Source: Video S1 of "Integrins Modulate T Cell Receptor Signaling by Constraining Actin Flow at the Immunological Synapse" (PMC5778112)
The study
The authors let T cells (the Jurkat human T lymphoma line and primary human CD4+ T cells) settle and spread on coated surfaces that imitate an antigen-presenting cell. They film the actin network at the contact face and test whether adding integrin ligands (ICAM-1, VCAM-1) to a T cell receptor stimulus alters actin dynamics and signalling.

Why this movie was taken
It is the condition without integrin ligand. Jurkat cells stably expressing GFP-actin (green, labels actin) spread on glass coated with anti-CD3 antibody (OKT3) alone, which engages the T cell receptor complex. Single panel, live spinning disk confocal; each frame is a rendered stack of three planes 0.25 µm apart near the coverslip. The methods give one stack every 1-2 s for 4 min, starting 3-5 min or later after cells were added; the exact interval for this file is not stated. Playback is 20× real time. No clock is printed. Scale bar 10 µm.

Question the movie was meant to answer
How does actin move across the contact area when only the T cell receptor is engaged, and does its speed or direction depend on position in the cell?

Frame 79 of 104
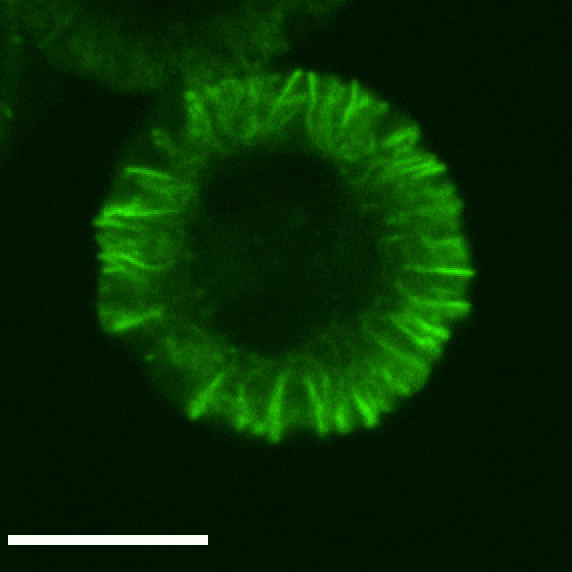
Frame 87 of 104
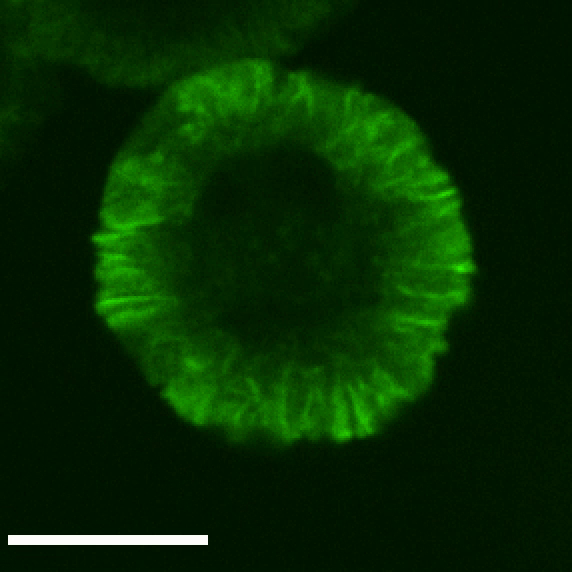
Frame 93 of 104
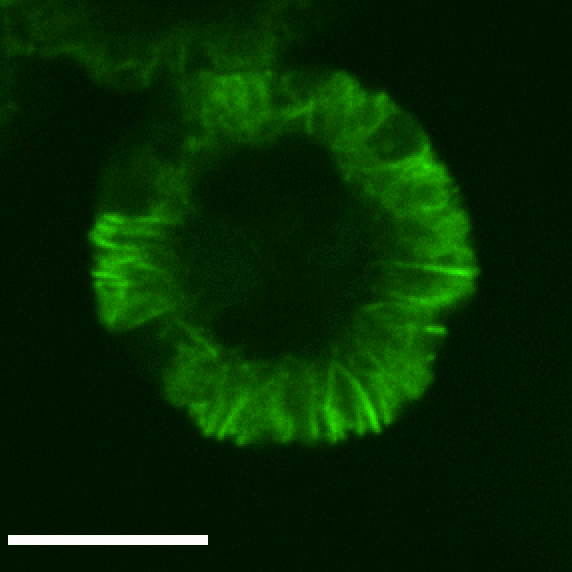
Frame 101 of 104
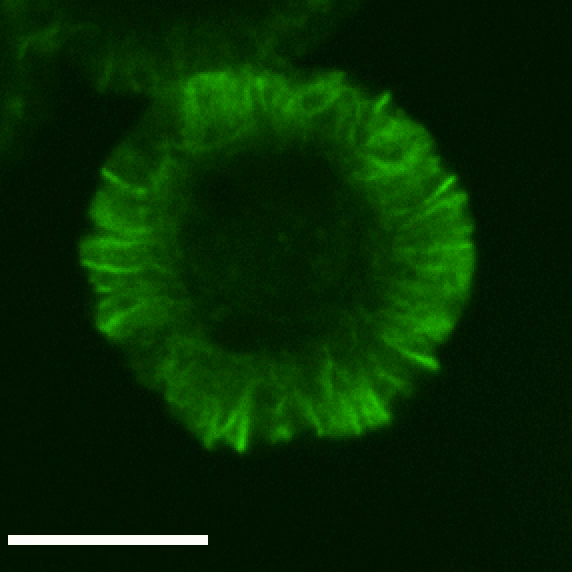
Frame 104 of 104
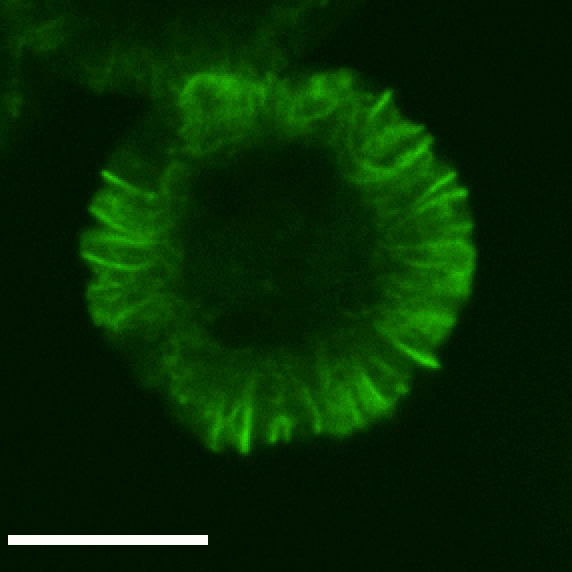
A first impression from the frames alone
A thin, straightened actin cable spans the emptied sectors, as if under tension. Seen: as the outer ring empties, the remaining actin at the inner border narrows to a thin continuous strand. By frame 98 it runs in nearly straight segments between actin-rich sectors, making the inner border angular. A thinner version spans the first gap at frames 27-33. Inference: straight segments pinned at their ends suggest a contractile circumferential bundle, perhaps a myosin II arc normally hidden by meshwork, rather than a passive remnant. Passive inward piling of the last network is the main alternative. The notes report the band but not its straightening or possible tension.

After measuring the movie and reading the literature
Inner actin strand exposed, but tension not shown
In one of six filmed T cells, emptying of part of the outer actin ring leaves a thin, nearly straight actin strand along the ring's inner edge, but there is no sign specific to the gap that it is pulled straight, and it is clearest just before a focus-like jump in the movie.

First, what was not tested: the movie has one actin channel, so neither myosin nor force can be checked. The strand is seen in 1 of 6 cells filmed and in 1 of 2 emptying episodes.

A T cell spreading on anti-CD3 builds an outer lamellipodium and, inside it, a sparser zone with concentric actomyosin arcs around an actin-poor centre (established). The first reader saw a sector of the outer ring empty and a thin cable along the inner border become straight, as if under tension.

The strand exists. In frames 89-98 the northwest sector loses over half its signal while south and southeast ring hold. A thin line with a corner, about half a micrometre wide, is left. In frames 96-98 its top limb is truly flat: it bows 1-2 px where a concentric arc would bow 17, and a synthetic curved strand is read correctly.

The change over time is not shown. Free tracing gave an impressive rise in straightness, but followed other fibres until the mesh had gone. Constrained tracking changes by about 1 px, below resolution, and a faint strand inside mesh cannot be read reliably. The inner border beside the gap did flatten between frames 88 and 94, which speaks for the reader, but the intact east border flattened and recovered with it. The first-gap band bows more with time.

Between frames 92 and 98 the strand dims 14% while its flanks lose 20% and 33%. That favours uncovering over thickening, but weakly, since the intact east ring also lost 11-17%. The strand moves inward about 0.15 µm per frame, the order of normal flow given the uncertain interval.

Focus matters. The coverslip-puncta index is lowest at frame 98, where the strand is crispest; the worst frame-to-frame match follows at once, with the sector refilling in two frames. A similar discontinuity ends the first gap. The strand's disappearance cannot be read as biology.

Of five other movies, S8 has a thin inner arc that stays round beside an actin-poor patch, S2 and S9 have curved inner arcs, S3 has emptied sectors without a strand, S4 no gap.

The source text searched, Figures 1, 2, 4, 7, 8 and the supplement do not describe it. Contractile arcs at this position are known. Best reading, inferred: an ordinary inner arc or network edge exposed by local lamellipodium loss. Tension remains undecided.

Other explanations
1) Myosin II arc under tension (15%). For: flat limb and angular border; contractile arcs known at this position. Against: no gap-specific straightening measurable, no brightening, first-gap band bows more with time, S8 arc stays round beside an actin-poor patch. A line taut from the start is not excluded. Needs myosin imaging, cutting and inhibition: none can be run.
2) Passive piling up of the last inflowing network (12%). For: inward motion, neighbouring fibres seem to merge into it; relative to the east ring (-11 to -17%) the strand (-14%) is roughly constant. Against: no rise in strand peak (99 to 85), also none relative to S and SE ring, which rise.
3) Optical rim of a raised membrane step or cell body, pure focus effect (13%). For: crispest at the focus-index minimum; flattening of the intact east border with the same time course and reversal at frame 100; both episodes end at a discontinuity. Against: southwest and NW strands are visible several frames before the jump, and S and SE ring signal holds while NW empties. S8 ring visibility against centre/ring brightness r=-0.54, confounded by bleaching. No z-series.

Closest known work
Nearest opened: PMC5560663 (passages): myosin 2-decorated concentric arcs just inside the lamellipodium of T cells; same position, evidence of tension; notes that formin-made arcs label poorly with GFP-actin, as used here. Left as new: only that a single nearly straight strand is exposed when a ring sector empties (one cell).
PMC4956410 (passages): Jurkat on anti-CD3 glass; actin drops sharply at the inner lamellipod edge, arcs encircle the empty centre. Same geometry; no straight strand in passages read.
PMC7049817 (passages): in-plane synapse tension from WASP foci and myosin II, synapse breaking on tension loss; not a strand across an emptied sector.
PMC4714978 (abstract only): arcs fuse into bundles that tension adhesions in non-muscle cells.
PMC9142150 (abstract only): B-cell contractile arcs.
Yi et al. 2012 and Murugesan et al. 2016 seen only as cited there.

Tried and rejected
Free minimum-cost tracing: apparent straightening rejected, path follows other fibres before frame 96. Threshold inner contour: rejected, hits its lower radius limit in the south. My first statement that the strand's rms does not differ from empty cytoplasm (1.81±0.91 px) is replaced by the synthetic-strand control: flatness in frames 96-98 is real, earlier shape is not measurable. Frame blending: frame 99 residual 0.35 against median 0.345, no evidence. Time skip across 98/99: radial shift +1.0 against usual -1.0 px with poor correlation, so neither a skip nor a refocus is proved. S8 ring visibility as focus proxy: confounded by bleaching.

